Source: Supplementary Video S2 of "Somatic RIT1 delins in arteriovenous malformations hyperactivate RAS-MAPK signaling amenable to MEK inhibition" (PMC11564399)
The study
The authors found somatic RIT1 variants in tissue from patients with arteriovenous malformations. They express these human variants mosaically in endothelial cells of zebrafish embryos and examine the vessels of the tail.

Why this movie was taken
To film circulating blood cells together with the vessels in a living, anaesthetised embryo. Tg(fli1a:Gal4; UAS:RFP) fish were crossed with Tg(LCR:GFP) and injected at the one-cell stage with the patient variant RIT1-P3. Red (RFP) marks endothelial cells; green (GFP) marks erythrocytes. The injected construct also links RIT1 to GFP (P2A), so endothelial cells expressing it may be green too. Single panel, light-sheet time-lapse, 10x objective; the methods give a 1 s interval. There is no printed clock. A scale bar is drawn, but its length is not known here. Embryo age is not stated. The panel, and so the exact variant, is inferred from the frames and file order.

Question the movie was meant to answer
Where do erythrocytes move in the tail vessels of this embryo, and how are those vessels arranged?

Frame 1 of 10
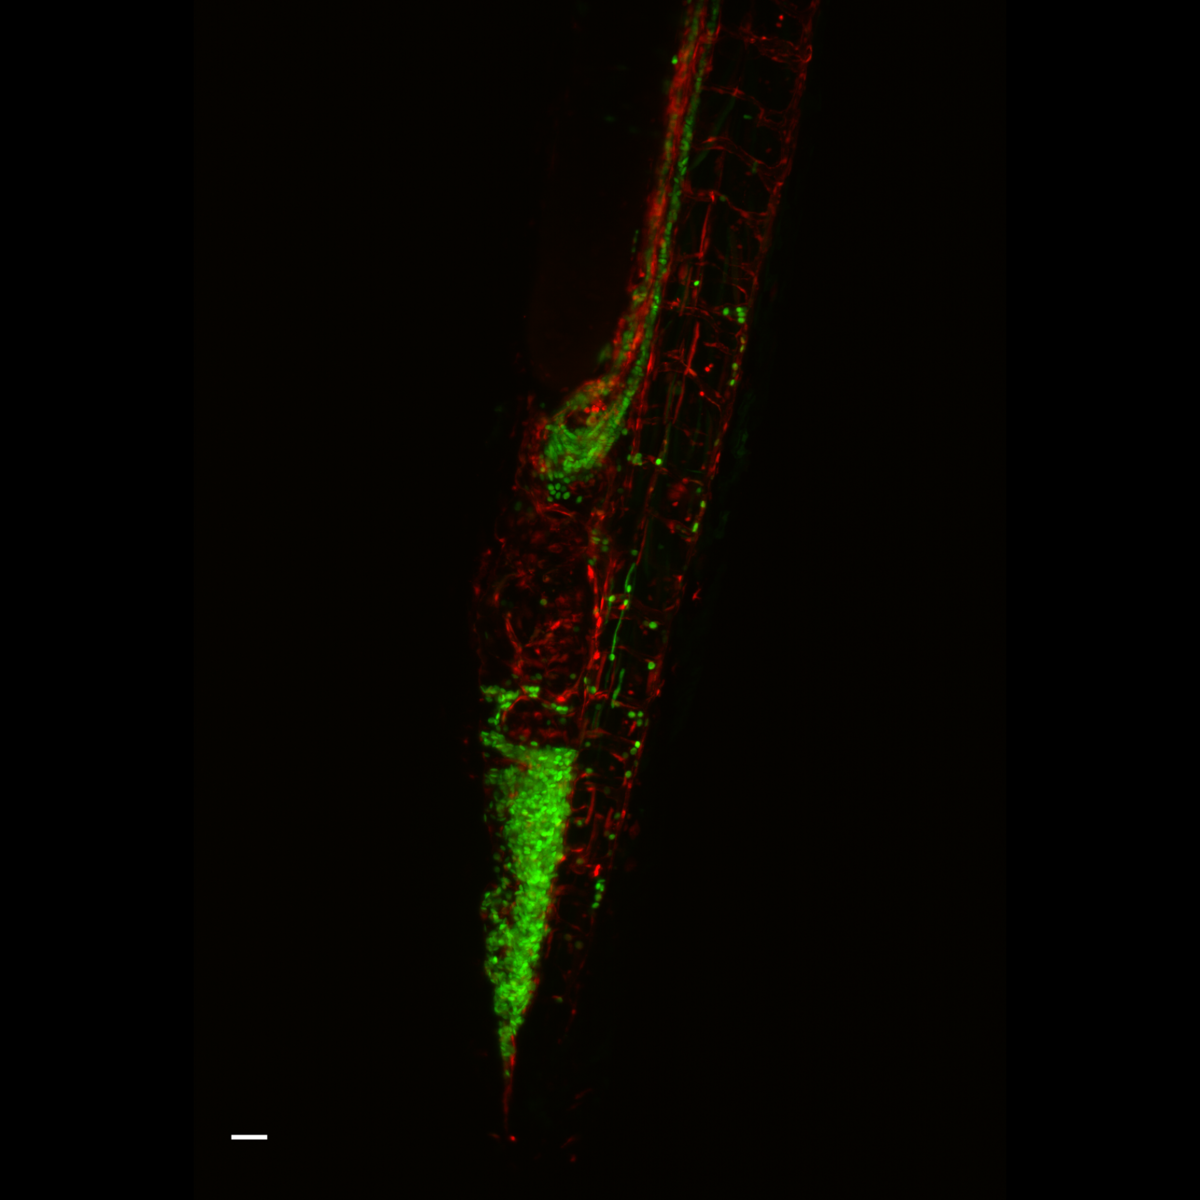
In a zebrafish embryo's tail, the heart normally drives erythrocytes down the dorsal aorta to near the tail tip, where they turn into the caudal vein and return headward. Side branches, the intersegmental vessels, climb between the somites to a dorsal longitudinal vessel. RIT1 is a Ras-family GTPase that can feed MAPK signalling. Here some endothelial cells should carry a patient variant, and the movie asks whether artery and vein stay separate and where blood goes.

The endothelium, marked by RFP, has built the intersegmental and dorsal vessels, but the ventral tail is abnormal. Erythrocytes line up in a column along the trunk's axial vessels, then gather in a rounded pocket near the end of the yolk extension. Just beyond it, a swollen, tangled endothelial network holds few erythrocytes. Farther tailward, hundreds of erythrocytes pack a widened ventral space that tapers toward the tip, while only scattered cells occupy the dorsal vessels.

The pocket could be where aortic blood turns early into the vein, an arteriovenous shunt, leaving the distal blood pooled. One frame cannot show flow, so that remains a guess. The packed oval bodies are erythrocytes by shape; the long, thin GFP-positive strands may instead be cells expressing the construct.

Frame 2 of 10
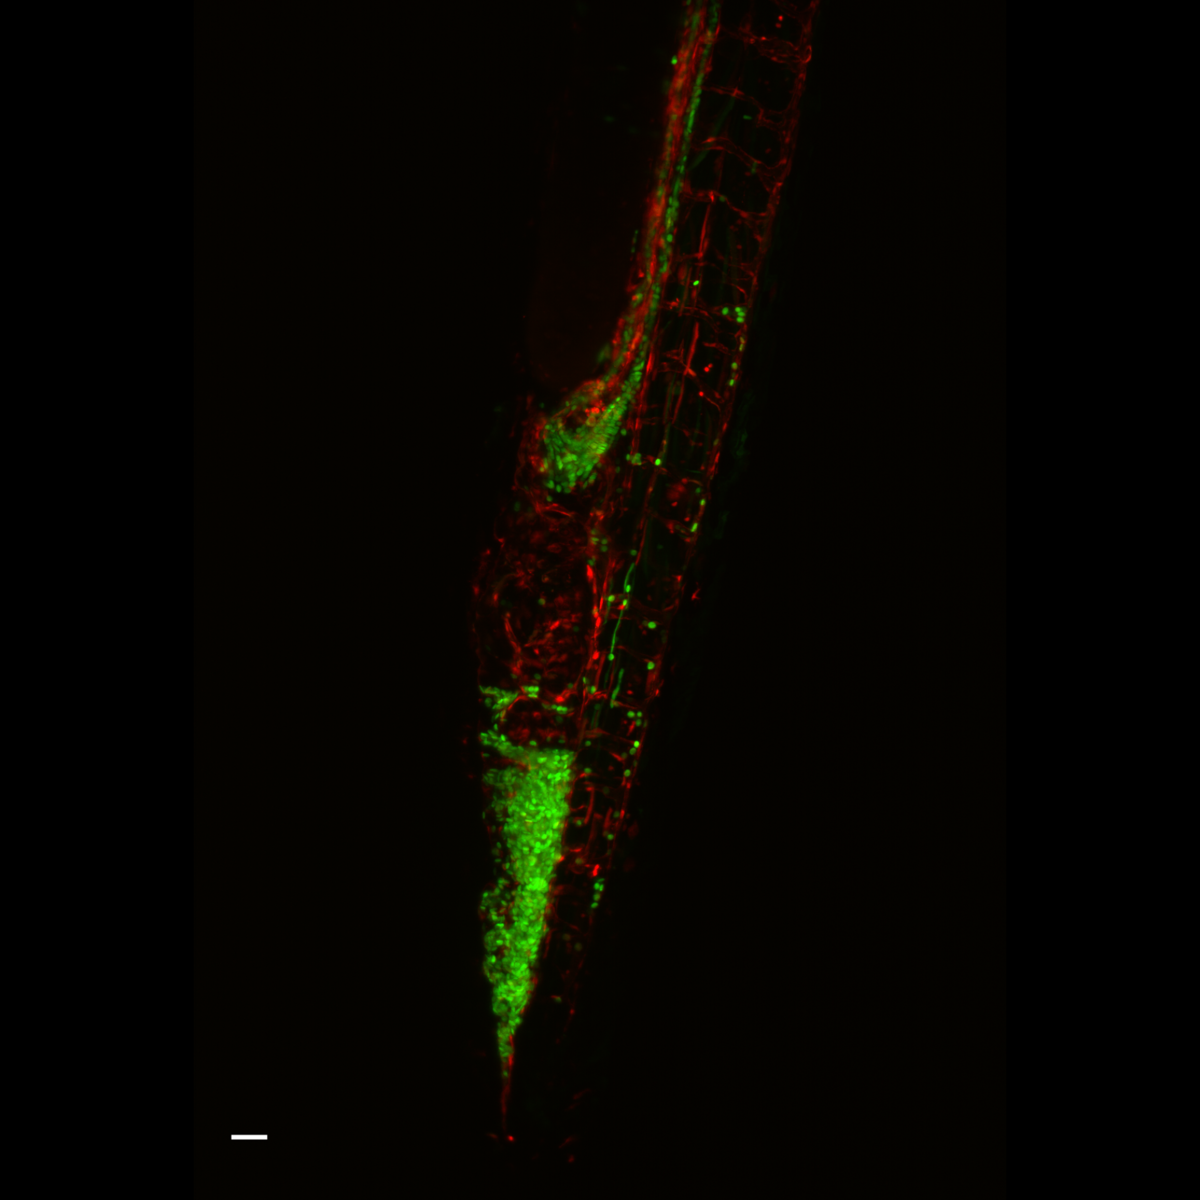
Blood in this tail behaves as two compartments. In the trunk's axial vessels and the pocket near the yolk extension, the erythrocytes have rearranged: the column's spacing differs, and the separate round cells at the pocket's tailward edge have given way to a different grouping. Aortic erythrocytes can travel many cell lengths in a second, so individuals cannot be matched and direction stays open, but this turnover fits live flow reaching the pocket.

Beyond it, the tangled endothelial network still carries few erythrocytes, while the packed distal pool creeps tailward. Its middle stretch has shifted together by roughly half a cell length, its headward edge has receded by about a third of one, and cells near the tail tip have hardly moved. The pool is therefore compacting against a closed or very narrow end, probably because erythrocytes settle where flow is too weak to carry them, although a weak push from the heart could do the same. Most scattered erythrocytes in the intersegmental and dorsal vessels, including a small cluster near the tail end, sit where they were, so those vessels appear barely perfused. This modestly supports an early turn or a blockage at the pocket, without distinguishing between them.

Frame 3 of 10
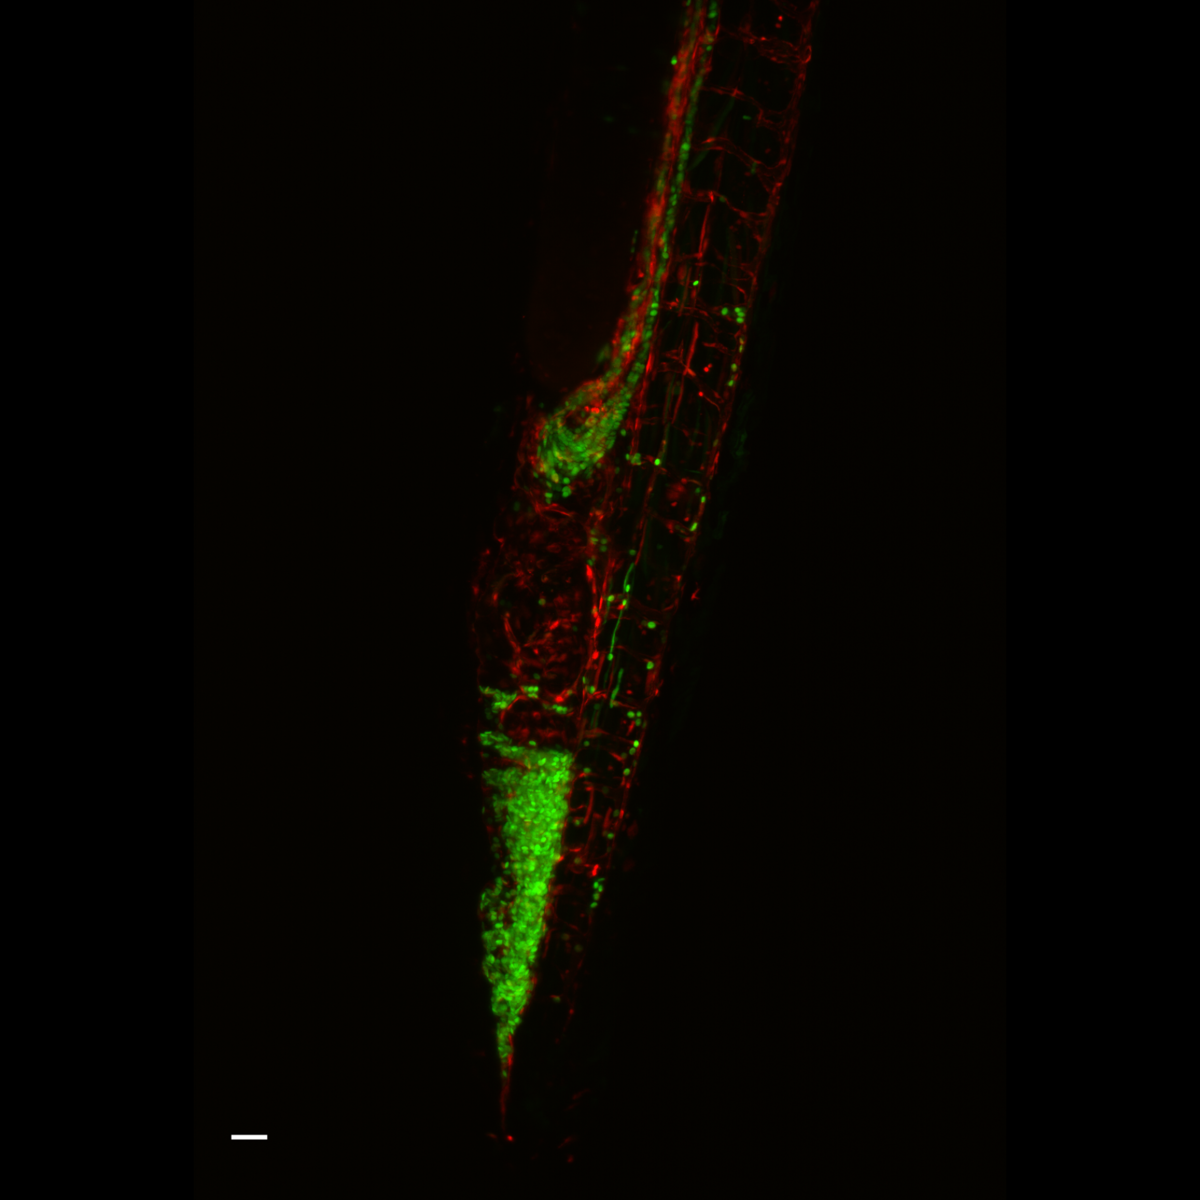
Blood in the pocket now looks as though it is turning a corner. Erythrocytes form curved rows that sweep from the dorsal column around an endothelial core and into the ventral limb, where more of them now line the path back toward the trunk. In the previous frame the cells at the dorsal entrance were stacked crosswise. Now the incoming column higher up is closer to single file and the pocket's ventral side is fuller, probably because the heartbeat was caught at a different phase. The arc favours an early U-turn from aorta to vein over a dead end, although direction still cannot be read from cells that can't be matched, and swirling in a blind sac could look similar.

The small erythrocyte cluster near the tail end is still lodged, but one cell in the dorsal longitudinal vessel, beside the headward part of the tangled network, is edging headward, so a trickle persists there. The distal pool keeps creeping tailward by up to half a cell length. The channel that skirts the endothelial island just headward of it has lost about a fifth of its erythrocyte-filled area, probably as those cells settle into the pool. No erythrocytes are seen crossing the tangled network to replace them, as expected if the turn diverts most flow before it gets there.

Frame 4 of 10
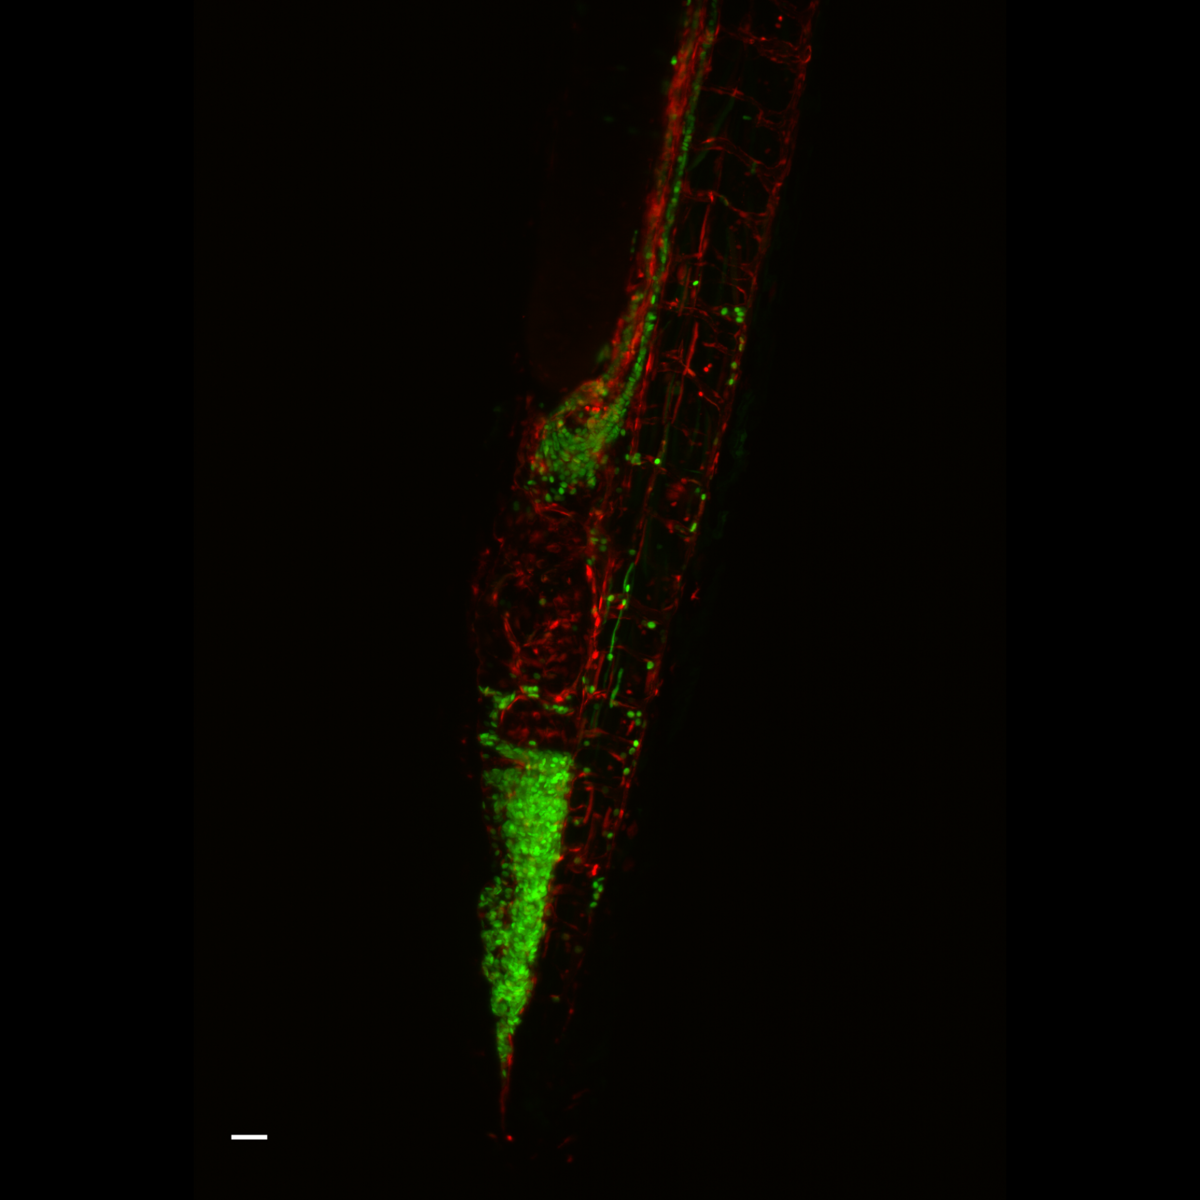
Blood is passing through the pocket in uneven pulses. The ventral limb leading back toward the trunk, well filled a frame ago, now holds noticeably fewer erythrocytes. The curved rows around the endothelial core have loosened into less aligned cells, with separate ones scattered along the pocket's tailward edge. Upstream, the dorsal column has thinned and shows gaps, yet its cells are again stacked where it enters the pocket. Because the core and vessel walls stay put, this is blood redistributing, not the vessel changing shape.

Clearing of the return limb fits venous drainage headward between pulses, which supports a connection out of the pocket. A to-and-fro slosh could also empty it, and sampling near once per second cannot follow a fast heartbeat.

The tail-end cluster has not moved, while the cell in the dorsal longitudinal vessel creeps headward by another third of a cell length, so that vessel is slow but not closed. The whole upper and middle part of the distal pool slides tailward again while its tip stays fixed. A steady, one-way creep fits settling and compaction better than pulsatile jostling. The pulse evidently moves little blood beyond the pocket.

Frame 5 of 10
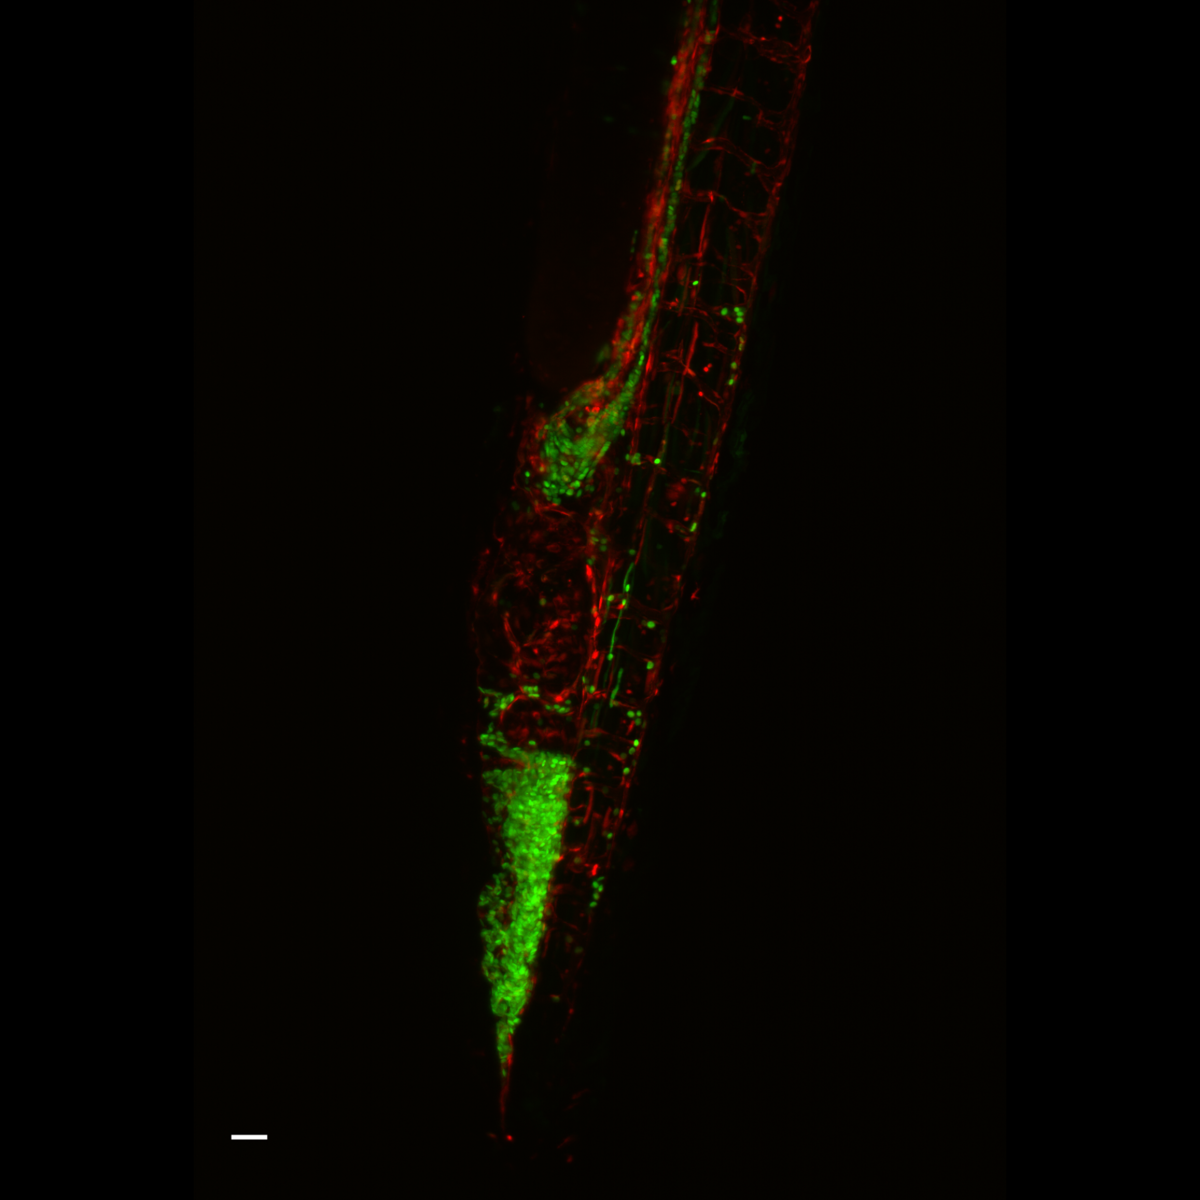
Blood is collecting against the pocket's tailward edge while pulsatile inflow continues. GFP there is nearly twice what it was a frame ago, as scattered cells have given way to a crowd that reaches the endothelial strand bordering the tangled network. At the dorsal entrance, erythrocytes that were stacked and individually distinct now merge into a smoother stream running obliquely into the pocket. Such smearing would fit cells moving during the exposure, though overlapping cells could look similar. Around the unchanged endothelial core the curved rows persist.

Erythrocytes still occupy the ventral limb beside the core, with no further emptying, so the thinning of a frame ago looks like a passing fluctuation. A U-turn into the vein remains likely, but swirling in a partly closed sac is not excluded.

The tail-end cluster is still lodged, and no erythrocytes are seen passing the strand. The distal pool continues its slow tailward creep at about the same pace, so it does not visibly respond to this filling.

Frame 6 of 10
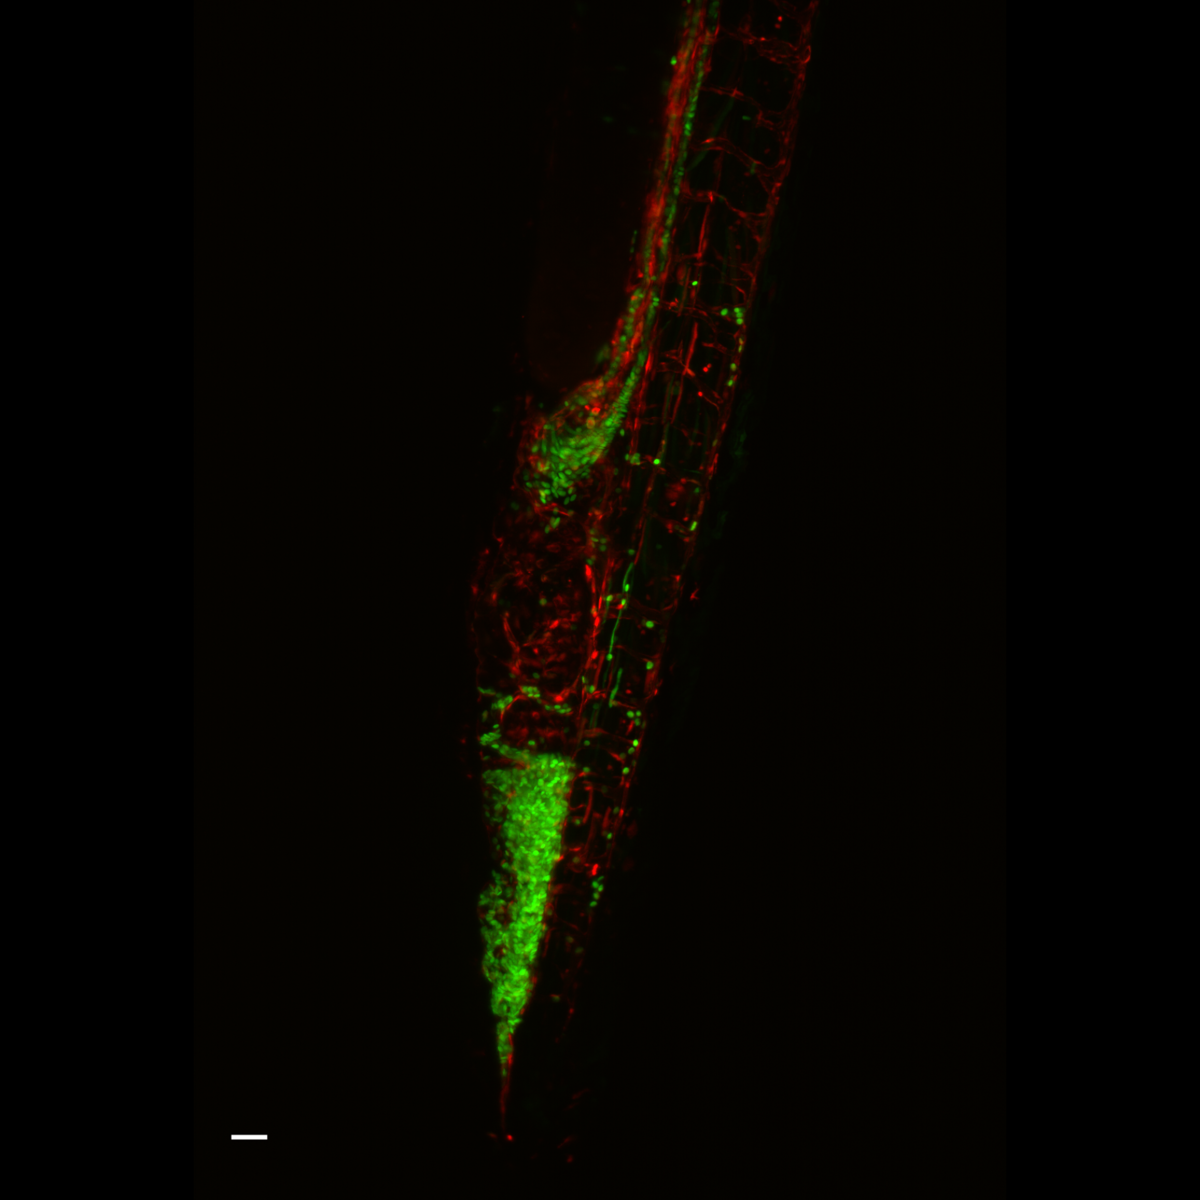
Erythrocytes crowded at the pocket's tailward edge have begun to break through. A few, about three cells' worth, now lie just beyond the endothelial strand that bordered the pocket, at the headward end of the tangled network, where none were visible a frame ago. The pocket probably has a narrow opening into this network, so a pulse can push some cells through. A loop of the same pocket passing at another depth could look similar, but the surrounding endothelium looks unchanged, which argues against a shift of the optical plane. Nothing shows these cells reaching the distal pool, which continues to creep tailward and pull back at its headward edge.

Inside the pocket, erythrocytes are better separated and lie in slanting rows. The smooth inflow has resolved into stacked cells again, and the ventral limb farther up the trunk looks better filled, although the stretch beside the core is sparser. This supports pulsatile turning flow with a leak, although the direction of the turn is still unresolved.

The tail-end cluster stays put. The erythrocyte that had been creeping headward in the dorsal longitudinal vessel is gone from view, probably carried off, which suggests slow, intermittent perfusion there.

